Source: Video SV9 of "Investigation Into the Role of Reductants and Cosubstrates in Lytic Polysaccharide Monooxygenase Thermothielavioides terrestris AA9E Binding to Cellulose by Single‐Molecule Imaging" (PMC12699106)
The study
The authors use single-molecule TIRF microscopy to image a dye-labelled fungal LPMO enzyme (TtAA9E) on purified, highly ordered algal cellulose fibrils (Cladophora aegagropila) fixed to a coverslip, while varying reductant, oxygen-scavenging buffer, pH and copper. No living cells are present.

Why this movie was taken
It is the condition without added reductant in the glucose oxidase/catalase (GODCAT) buffer at pH 7.5, for comparison with added ascorbic acid and with a second oxygen-scavenging buffer. The buffer also contains Trolox, an antioxidant. Single greyscale panel: the signal is Cy5 on the enzyme (637 nm excitation); the cellulose itself is unlabelled. Enzyme was typically 50-100 pM, loaded just before imaging, at room temperature. Camera integration was 1 s per frame; the exact frame interval of this file is not stated. The matching figure panel is 31.8 x 31.8 µm, but whether the movie has the same crop is unsure. No scale bar or clock.

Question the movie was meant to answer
Does the enzyme bind cellulose fibrils in this buffer without added reductant, and where, how much and how does this change over time?

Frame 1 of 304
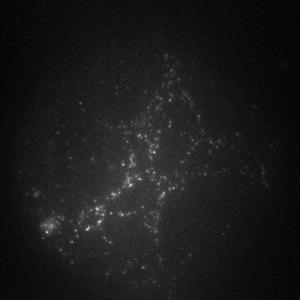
The system is a fungal enzyme meeting its solid substrate. TtAA9E is a copper enzyme; AA9 LPMOs are known to lay a flat face, with the copper held by two histidines, onto crystalline cellulose. Once a reductant converts Cu(II) to Cu(I), the copper uses H2O2 or O2 to oxidatively break glucan chains, and in other AA9 work the reduced form binds cellulose more tightly. Here no reductant was added, and GODCAT consumes O2 while its catalase removes the H2O2 produced, so the enzyme probably starts mostly as Cu(II) with little cosubstrate. Trolox could still donate some electrons. The movie therefore tests how much binding occurs without deliberate priming.

Binding is already well under way: Cy5-enzyme forms discrete spots strung along branching, crossing lines that trace the otherwise invisible fibrils, with far fewer spots on the surrounding glass. Freely diffusing enzyme would blur out over a 1 s exposure, so these molecules are held in place. Occupancy is patchy, with brighter, merged spots along some bundles and a diffuse clump at one end of the network, probably several enzymes on piled-up cellulose or an enzyme aggregate. One frame cannot separate stable from transient binding, or show any cleavage.

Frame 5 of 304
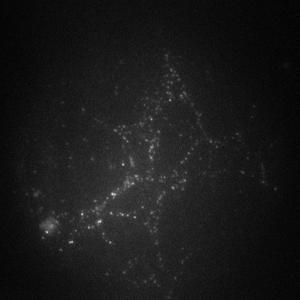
TtAA9E is exchanging on a fixed fibril network: individual enzymes are lost and gained within a few frames, while the lines they trace stay put. Along the thick diagonal bundle near the clump, several of the brightest spots fade or vanish, whereas new ones light up on the same bundle and on the short side fibril beside it. New spots on these lines suggest that fresh enzyme is landing from solution, so binding without added reductant continues beyond the initial load. Other molecules hold on throughout, including one beside a short bundle and one at the clump's edge, so dwell times differ.

Losses of bright spots outweigh gains along the diagonal bundle, and the network is somewhat dimmer overall. Unbinding and Cy5 bleaching both probably contribute; a bleached enzyme could remain bound unseen. Some stretches appear as smooth streaks, which could be crowded enzymes or short-range sliding, but no molecule can be followed travelling along a fibril.

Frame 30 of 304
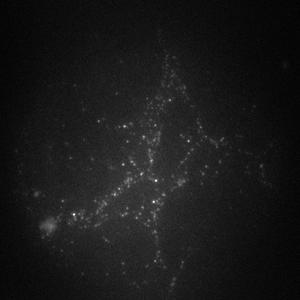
TtAA9E settles from its early loss into a near balance between arrival and departure. Enzyme signal along the fibrils drops by roughly 15-20% over about the first ten frames, then holds almost level to frame 30, so the early decline was real but short. Bleaching of enzymes already bound, or loss of loosely held ones, could produce such a fast first phase.

Turnover is uneven in time, while the same fibrils remain decorated. A bright molecule at the junction beyond the upper end of the diagonal bundle arrives by frame 14 and is still there, and another near the right-hand branch also lasts many frames. A bright one on the upper left branch is gone within about ten frames. The molecule beside the short bundle has stayed, whereas the one at the clump's edge has left or bleached.

This spread suggests weak and tighter binding modes coexist without added reductant, perhaps reflecting different cellulose faces or defects, or a few Trolox-reduced enzymes. Repeated rebinding at one site could mimic long residence. The fibril above the junction briefly turns into a smooth streak and then resolves into spots. Long-lasting spots keep their places, so fast exchange or crowding explains the streak better than sliding.

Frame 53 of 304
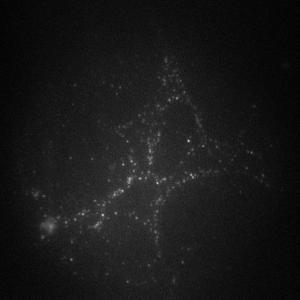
TtAA9E keeps turning over on the cellulose, with fibril-bound signal at its lowest level so far but only slightly below frame 30, while the occupied stretches are redistributed. The branch leading away from the junction was patchy at frame 30 and is now an almost continuous row of enzymes, while the short line above it has thinned. The junction molecule lasts to about frame 45. Near the clump, another bright enzyme appears by frame 32 and is lost at about 46.

The paths that appear and disappear are probably sections of one fixed mesh that different enzymes happen to fill. The companion movie with ascorbic acid shows this same mesh so densely covered that its outline is complete, and there the main fibrils stay still. Nearly all enzymes here lie on those paths, so a row that appears marks newly filled sites, and a row that fades marks sites that have emptied or bleached.

Several of the steadiest spots, including the one beside the short bundle, hold exactly the same position and lie off the mapped fibrils. They are probably stuck to glass, which weakens my earlier case for a tighter binding mode. The one beside the short bundle loses about a quarter of its brightness at frames 40-46 and then holds steady, so it probably carries more than one dye.

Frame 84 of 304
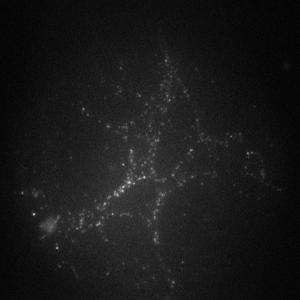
TtAA9E keeps binding without added reductant, and different stretches of the fixed cellulose mesh become visible as enzymes fill and leave them. The oblique row on the left of the upper triangle breaks up, a row outlines the upper left branch by frame 74, and enzymes trace a curved hook at the far right by frame 84. These changes look like strands changing course, but each path is also present in the densely covered mesh of the companion ascorbate movie, and enzymes that persist on a fibril hold their place. Sparse, changing occupancy of neighbouring fibrils is therefore the better explanation than movement of the cellulose.

From about frame 64, the upper diagonal bundle carries a denser row of enzymes. Several aligned fibrils there probably offer more sites side by side, so crowding needs no change in how tightly each enzyme binds.

Turnover continues: two bright enzymes between clump and bundle at frame 58 are gone by 69. Even so, the fibril-bound signal is no longer falling and is beginning to edge up, so arrivals now slightly exceed unbinding and bleaching.

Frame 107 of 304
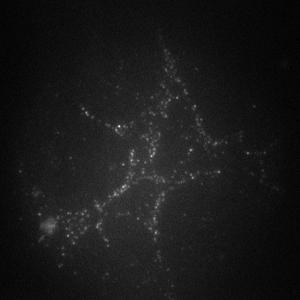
TtAA9E fills a continuous path and then leaves part of it. Around frame 95 enzymes form a row from the upper left branch down to the diagonal bundle; by frame 107 that row has opened, leaving a short spur and a small curl at the branch's inner end. The path belongs to the fixed mesh, so its sites are losing enzymes, by unbinding or bleaching, faster than they are refilled. The smooth arch at the top of the bundle is probably enzymes too close together, or exchanging too fast, to resolve.

The dense row on the diagonal bundle persists to about frame 99, then dims by about a quarter, so it was not lasting accumulation. Across the whole mesh, however, fibril-bound signal is now about 15% above its low point around frames 31-53, so enzyme is slowly accumulating overall. Two bright enzymes near the clump are lost by frame 88, while the isolated one beside the left spur remains.

A diffuse body wanders past the right-hand hook and off across the bare glass between frames 86 and 105, free in solution unlike the enzymes on the mesh. It is probably an aggregate or enzyme-coated cellulose fragment; its origin, and any link to cleavage, is unclear.

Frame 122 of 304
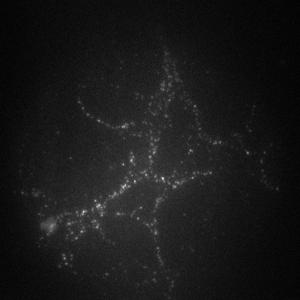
TtAA9E fills more of the cellulose mesh, so that stretches which looked separate now read as connected. Around frames 109-112 enzymes mark the strand running from the lower branch almost straight up into the central junction; by frame 115 they mark its other arm, toward the right-hand branch. Both arms exist in the mesh, so the apparent swing is a change in which arm carries more enzyme. A faint row also comes to bridge the lower end of the diagonal bundle and the lower branch, and is still there at frame 122. Enzymes round out the curl on the upper left branch into a smooth curve, and the arch above the bundle resolves into separate molecules.

Single enzymes still turn over: the bright one at the curl is lost at about frame 111, while another appears at the junction by frame 117 and stays. Enzyme also brightens at the bundle's lower end.

Fibril-bound signal is now roughly a quarter above its low around frames 31-53, while spots off the mesh have not increased. Arrivals therefore exceed unbinding and bleaching specifically on cellulose. A slow approach to a higher occupancy is probable, but the movie cannot say whether the copper state changes.

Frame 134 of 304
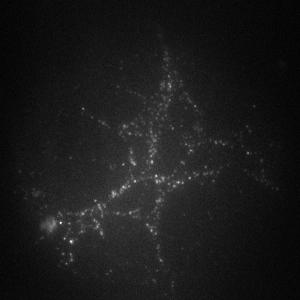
TtAA9E keeps landing and leaving, and the connected look of frame 122 is temporary because neighbouring stretches fill and empty independently. Enzymes favour the strand from the lower branch up to the central junction at frames 126-128, then the arm toward the right-hand branch again by 130-134. The bridging row blurs into a faint streak around 128 and reappears as separate enzymes that no longer clearly reach the lower branch. Cellulose strands are not parting and rejoining here: both arms and the bridge are fixed paths, so the changing links report occupancy.

The upper left branch loses its smooth inner end by 130, leaving a few enzymes and a loose cluster, through unbinding or bleaching that outpaces local refilling.

Exchange remains quick: the junction enzyme from frame 117 is gone by about 127, and two near the clump appear by 132 and brighten by 134. Overall fibril-bound signal still creeps upward, so local losses are more than repaid elsewhere. Binding persists without added reductant, mostly as short visits among a few longer stays.

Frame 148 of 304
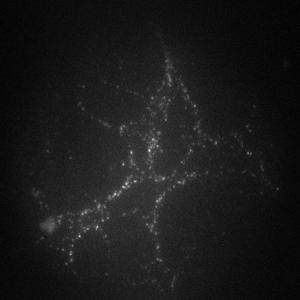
TtAA9E continues to build up on the cellulose, with fibril-bound signal now about 40% above its low around frames 31-53. The gain is patchy. From about frame 139 enzymes outline the lower branch's join with the right-hand branch as one smooth curve, as they did near frame 115, while the arch linking the diagonal bundle to the central junction opens into a gap and the bridging row thins to a few enzymes. Each is a fixed stretch of the mesh being revisited or vacated; the return of a familiar outline means the same sites were filled again.

Near the clump, scattered enzymes give way to a clear curved row by 146-148, while the right side of the upper triangle becomes more continuous. New binding along existing fibrils explains both.

Of the two bright enzymes near the clump, one is lost by 136 and the other by 139. Short visits still dominate, yet arrivals now exceed losses. With the background level steady and the off-fibril spots no more numerous, this growth belongs to the cellulose and is not a change in illumination or focus.

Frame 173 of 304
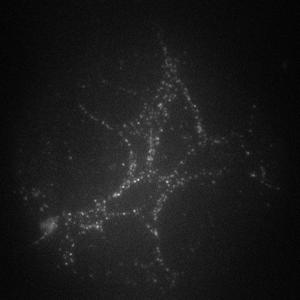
TtAA9E refills stretches of cellulose that it had occupied before. A row of enzymes reconnects the inner end of the upper left branch with the diagonal bundle, partly by frame 152 and more clearly from 161, much as near frame 95. The gap between bundle and central junction closes around 165-169, and the thinned bridging row reforms as a nearly straight line by 169-173. Repeated recovery of exactly the same paths is what independent binding to fixed fibrils would give, and needs no movement of the cellulose.

The curved row near the clump loosens into scattered enzymes, and a faint streak extends from the clump by 165-173, along a fibril that runs there in the companion ascorbate movie.

One unusually bright spot on the right side of the upper triangle appears at about 157, keeps both position and brightness to 170, dims at 171 and is gone by 172. Such a plateau with a nearly abrupt end suits one tightly held molecule or small aggregate that unbinds or bleaches. At the bridge's tip another enzyme arrives at about 169 and stays. The isolated spot beside the left spur persists, and fibril-bound signal holds its earlier gain.

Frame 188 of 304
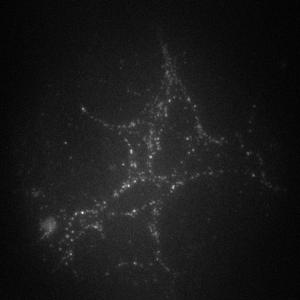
TtAA9E spreads along connecting stretches of the cellulose mesh. The bridging row lengthens past its former tip and reaches the lower branch by frame 185, and by 188 enzymes trace it up into that branch's top. Meanwhile the smooth join between lower branch and right-hand branch loses enzymes and shows a gap by 188. The inner end of the upper left branch fills toward the upper triangle, and the enzymes near the clump gather into an arc. Because these paths are fixed in the mesh, filling of the bridge and emptying of the join are probably separate events rather than one strand changing partners.

One enzyme at the bridge's former tip holds its position throughout, even as the row extends beyond it, through either long residence or repeated rebinding at a favoured site. Another spot, between clump and bundle, brightens sharply by about 184 at a site that was already occupied, so a second enzyme probably landed within its blur. One at the foot of the central strand is lost at about 182. Long stays therefore occur without added reductant, but the copper state remains unknown.

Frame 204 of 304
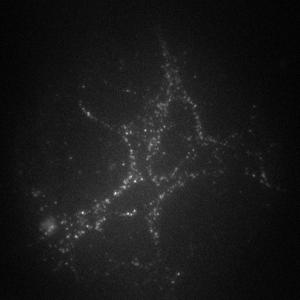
TtAA9E keeps exchanging, and shifting occupancy redraws the mesh without moving it. The strand from the lower branch up to the central junction carries enzymes at 191; by 199 they outline instead the curve into the right-hand branch, and this stays visible. The bridging row reaches toward that curve around 196-201, then shrinks to a few bright enzymes at its former tip. A gap opens between the bundle and central junction, while a row fills obliquely from that junction toward the right of the upper triangle. All of these are known paths of the fixed mesh, so selective loss and new binding explain the changes.

The bright spot between clump and bundle stays at the same point to 204, fading gradually after a peak near 194 while enzymes around it spread into a broader band. Repeated rebinding at one site remains possible. In contrast, a bright neighbour at 191 is gone by 193, and another on the bundle at 193 is gone by 196. From about frame 200 a different site on the bundle brightens strongly. Short visits and long stays therefore coexist without added reductant, and the earlier gain in bound enzyme is maintained.

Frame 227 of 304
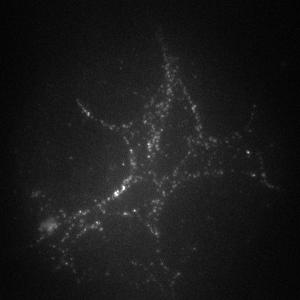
TtAA9E becomes locally concentrated on the diagonal bundle as binding across the mesh also grows. The bundle's upper part carries a dense row by 212. One stretch then stays bright through 215-223 and merges into an intense patch by 227, probably several enzymes too close to resolve. Bundled fibrils offer many sites side by side, so more arrivals can explain this; tighter, reduced-copper binding is not required.

Fibril-bound signal is now about 60% above its low around frames 31-53. Enzymes also trace the right-hand row farther toward the hook. Elsewhere they come and go: the lower branch's smooth join to the right loosens while the strand below the central junction fills, and the bridging row lengthens around 212-219 before thinning to a few enzymes.

The enzyme at the bridge's former tip still holds its position, and another near the hook lasts from about 211 to 227. In contrast, the spot between clump and bundle drops to a dim remainder at about 208, and a bright visitor on the lower branch is gone by 215. Individual enzymes therefore remain exchangeable even as their number on the cellulose rises.

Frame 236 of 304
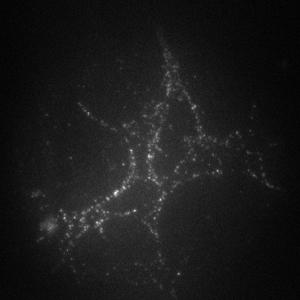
TtAA9E disperses from the crowded stretch of the diagonal bundle, so the patch at frame 227 was a temporary concentration. It is still intense at 229, then loses neighbours from about 231 until one bright spot dominates at 236; the bundle's signal falls by about a quarter. The row around it stays in view, and that bright spot has held its place since about frame 200, so unbinding or bleaching of its neighbours explains the change.

Meanwhile enzymes fill the foot of the central strand, which had seemed to end short of the central junction, and by 233-236 trace one smooth path into the lower branch. The bridging row also fills in again toward the bundle. These are fixed paths gaining enzyme while the bundle loses it.

The enzyme at the bridge's former tip persists, whereas its brighter neighbour fades by 231 and the one near the hook is largely gone by 229. A spot on the central strand, present since about 212, holds through 236. Enzymes near the clump become more numerous. Loss is local, and across the mesh bound enzyme still increases slightly.

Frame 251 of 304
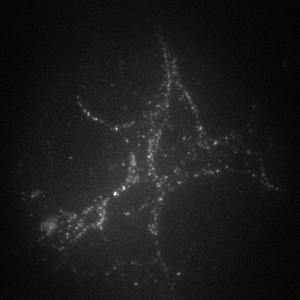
TtAA9E reaches its highest coverage so far, with fibril-bound signal about 80% above its low around frames 31-53, and the added enzymes bring out fine features of the mesh. Near the clump, scattered enzymes resolve by 249-251 into a row that turns sharply off the diagonal bundle and meets a second row running back toward the clump. Enzymes outline a small loop at the foot of the lower branch from about 243, and trace the inner end of the upper left branch up toward the upper triangle by 246-251. The same fan, loop and branch appear in the densely covered companion mesh, so these are existing cellulose strands being filled. The central strand's junction thins around 243-246 and then refills.

The long-lived enzyme at the bridge's former tip is last clear at 239, after a stay of about 70 frames, while its neighbour flickers on. Unbinding or bleaching could have removed it. A faint row leads obliquely from there to the lower branch.

The bright spot on the bundle holds through 251, whereas one on the lower branch brightens at 244 and fades by 251. Coverage therefore grows without added reductant although single stays differ widely.

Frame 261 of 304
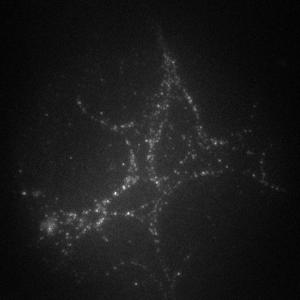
TtAA9E again fills the bridge between the diagonal bundle and the lower branch. Enzymes first extend from the bundle to the bridge's former tip at 254-256, then trace a smooth arch into the lower branch by 259. The order looks like growth along a line, but the bridge is a fixed fibril path, so separate landings at neighbouring sites are the likely cause. The bright spot at the former tip fades around 257-260 and is bright again at 261, so repeated rebinding or blinking could mimic one long stay there.

Enzymes also outline the join between the lower branch and the right-hand branch at 258-259, more sparsely by 261, and the loop at the lower branch's foot becomes less complete. The sharply turning row near the clump breaks into scattered enzymes.

The bright spot on the bundle keeps its brightness to about 259 and dims over 260-261, while one on the upper left branch lasts to about 260 and then fades. Unbinding or bleaching fits both. Overall coverage slips slightly from its peak but remains well above the early level.

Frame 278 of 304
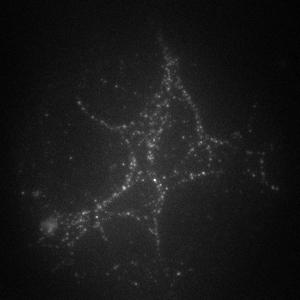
TtAA9E coverage dips by about a tenth from its peak near frames 237-251, and the remaining enzymes mark different arms of the mesh. They run from the lower branch into the right-hand branch in one long curve at 267-269, but by 278 they instead trace its other arm up to the central junction, with few left in between. Both arms are fixed, so this is a change of occupancy and not of partner. An enzyme at that junction is bright from 272 to 278 and holds its place. It sits where the early junction molecule stayed from about frame 14 to 45, so this site has probably been bound again. The bridging row weakens at 267-269 and returns as an arch from 275, while a short row fills a small loop at the upper triangle's right corner.

On the diagonal bundle, one spot persists throughout, whereas its neighbour toward the clump dims by 269, jumps back at 270 and dims again from 275. Such abrupt returns at one point favour repeated binding or dye blinking.

The clump loses its bright spots and becomes more diffuse by 275-278, through unbinding, bleaching or lifting. Binding without added reductant remains widespread.

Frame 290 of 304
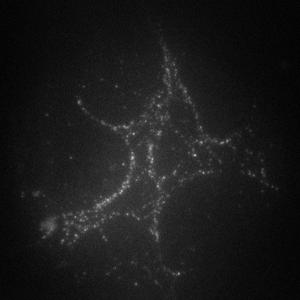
TtAA9E becomes more evenly spread along the diagonal bundle as the central strand fills below it. Separate spots on the bundle give way to a nearly continuous row from about 284, while the persistent bright one there drops sharply at 282 and merges into its neighbours. The bundle's total signal stays below its frame 227 peak, so the row reflects even filling by more, dimmer spots rather than a new concentration.

Enzymes trace the central strand to its junction by 280-282 and smoothly into the lower branch through 288; by 290 they also mark the fork toward the right-hand branch. The lower branch's own curve into the right-hand branch, outlined at 280-282, thins from 284. The junction enzyme seen since 272 stays through 286, then is gone by 288, by unbinding or bleaching.

From 286 enzymes light up a faint strand from the foot of the lower branch toward a previously isolated spot, and its far end by 290. A fibril runs along this strand in the companion ascorbate movie, so this lone spot probably sits on cellulose that was simply unoccupied. Binding without added reductant remains widespread.

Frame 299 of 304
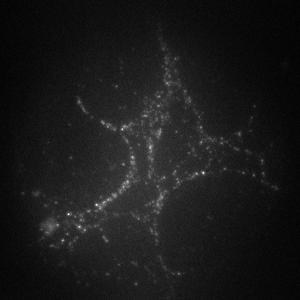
TtAA9E coverage climbs again, back to near its earlier peak, while several enzymes settle into stays of a few frames. Enzymes run along the central strand into the lower branch through 293, then thin at its foot from 295 until the row ends short of the junction by 299. Over the same frames they fill the join between the lower branch and the right-hand branch, and by 299 trace that path sparsely out to the hook. The bridging arch, clear to 293, breaks up by 295 and is only a faint streak at 299. All of these are stretches of the fixed mesh, so they are losing and gaining enzyme side by side.

Single enzymes hold place as this happens: one at the upper left branch's inner end, one on the diagonal bundle from 296 and one near the clump from 297, all still bright at 299. The last two appear at nearly full brightness between one frame and the next, as expected for single molecules landing from solution.

The strand from the lower branch's foot now curves visibly to the formerly lone spot, strengthening the case that this spot sits on cellulose.

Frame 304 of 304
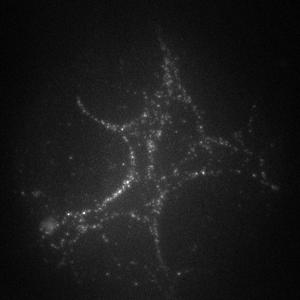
TtAA9E ends the movie widely bound, still exchanging, and at its highest coverage. The bridging arch, only a faint streak at 299, fills in from 301 and by 304 runs as a row of enzymes from near the clump to the lower branch, while the row linking that branch to the right-hand branch thins. Enzymes also close a gap along the upper left branch, and the upper diagonal bundle's signal rises by about 70% within a few frames, close to its frame 227 level. New binding on the fixed fibrils explains these gains.

The enzyme on the bundle since 296 is gone by 303, whereas the one at the upper left branch's inner end stays to 304.

Across the movie, TtAA9E binds these fibrils without added reductant, mostly through short visits and some longer stays. After a brief initial loss and a low around frames 31-53, fibril-bound signal rises by roughly 80%, so arrivals outpace unbinding and bleaching. Crowding, bleaching and blinking limit how well dwell times can be read, and the movie cannot reveal the copper state or cleavage.

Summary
TtAA9E is a copper enzyme that attacks crystalline cellulose. It has no separate cellulose-binding module (PMC8939357), so its catalytic domain must do the binding. With no added reductant, and with GODCAT removing O2 and its catalase removing H2O2, it was probably mostly Cu(II) with little cosubstrate, though Trolox might donate some electrons. Binding was already widespread at frame 1, when Cy5-enzymes outlined a branching fibril network and only sparse spots lay elsewhere. Fibril-bound signal fell by roughly 15-20% over about the first ten frames, reached a low around frames 31-53, then rose by about 80% to frames 237-251, dipped slightly, and was highest at 300-304. Spots off the network did not increase.

Individual enzymes exchanged throughout: about half of the bright visits lasted two frames or fewer, while others stayed far longer, such as the junction molecule (about 14-45) and one at the bridge's tip (169-239). Enzyme crowded on the diagonal bundle at 212-227, thinned by 236, and crowded there again after 299.

The main cellulose fibrils stayed fixed. Rows of enzymes that seemed to swing, open and rejoin (bridge, lower branch) were different stretches of one mesh filling and emptying. The companion ascorbate movie shows this same mesh fully outlined and still, and nearly all enzymes here lie on its paths. The interval is unstated, so times are frame numbers only.

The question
Answered for this buffer, in relative terms. TtAA9E binds cellulose without added reductant: rows of spots trace fibrils at frames 1, 107, 188, 251 and 304. Binding is patchy and often densest along the diagonal bundle (227, 304). Over time single enzymes come and go, while total occupancy, after a short early loss, grows substantially. Bright arrivals become somewhat more frequent in the second half while mean stay does not lengthen, so more landings probably explain the gain.

The absolute amount is not resolved, because crowded spots merge. Dwell times are confounded by bleaching, blinking and rebinding. The companion movies with ascorbic acid and with the other oxygen scavenger show the same field: with ascorbate the mesh looks almost continuously coated, in keeping with other AA9 work where copper reduction raised both affinity and binding capacity, although oxidized enzyme still bound (PMC5798298). Imaging order, enzyme load and display scale are not known, so the movies do not give a measured ratio. Neither copper state nor cleavage is visible here.

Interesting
1. Occupancy climbs by about 80% after its low around frames 31-53 without added reductant. Slow binding toward equilibrium is the simplest cause; gradual copper reduction by Trolox is a guess. Companion movies at pH 5 without reductant also gain signal, including one with copper-stripped enzyme, so copper need not be involved. The rise is clear, its cause uncertain. Repeat with apo enzyme at pH 7.5, with and without Trolox, and at several enzyme concentrations.

2. Some sites appear to be reoccupied: the central junction holds a bright enzyme at about 14-45 and again at 272-286, and a bundle spot that was bright from about 200 dims by 269, returns at 270-274 and dims again. Defects or favoured cellulose faces could cause this, but blinking or unresolved neighbours fit too. Confidence is moderate. Map localisations over long recordings, use two dye colours, and correlate with AFM.

3. Enzyme crowds transiently on the diagonal bundle (212-227), then disperses while the row remains visible. This could reflect bundled fibrils offering more sites, or clustering of enzymes. The crowding is clear, its mechanism uncertain. Titrate enzyme, count bleaching steps, and compare a dye-labelled non-binding protein.

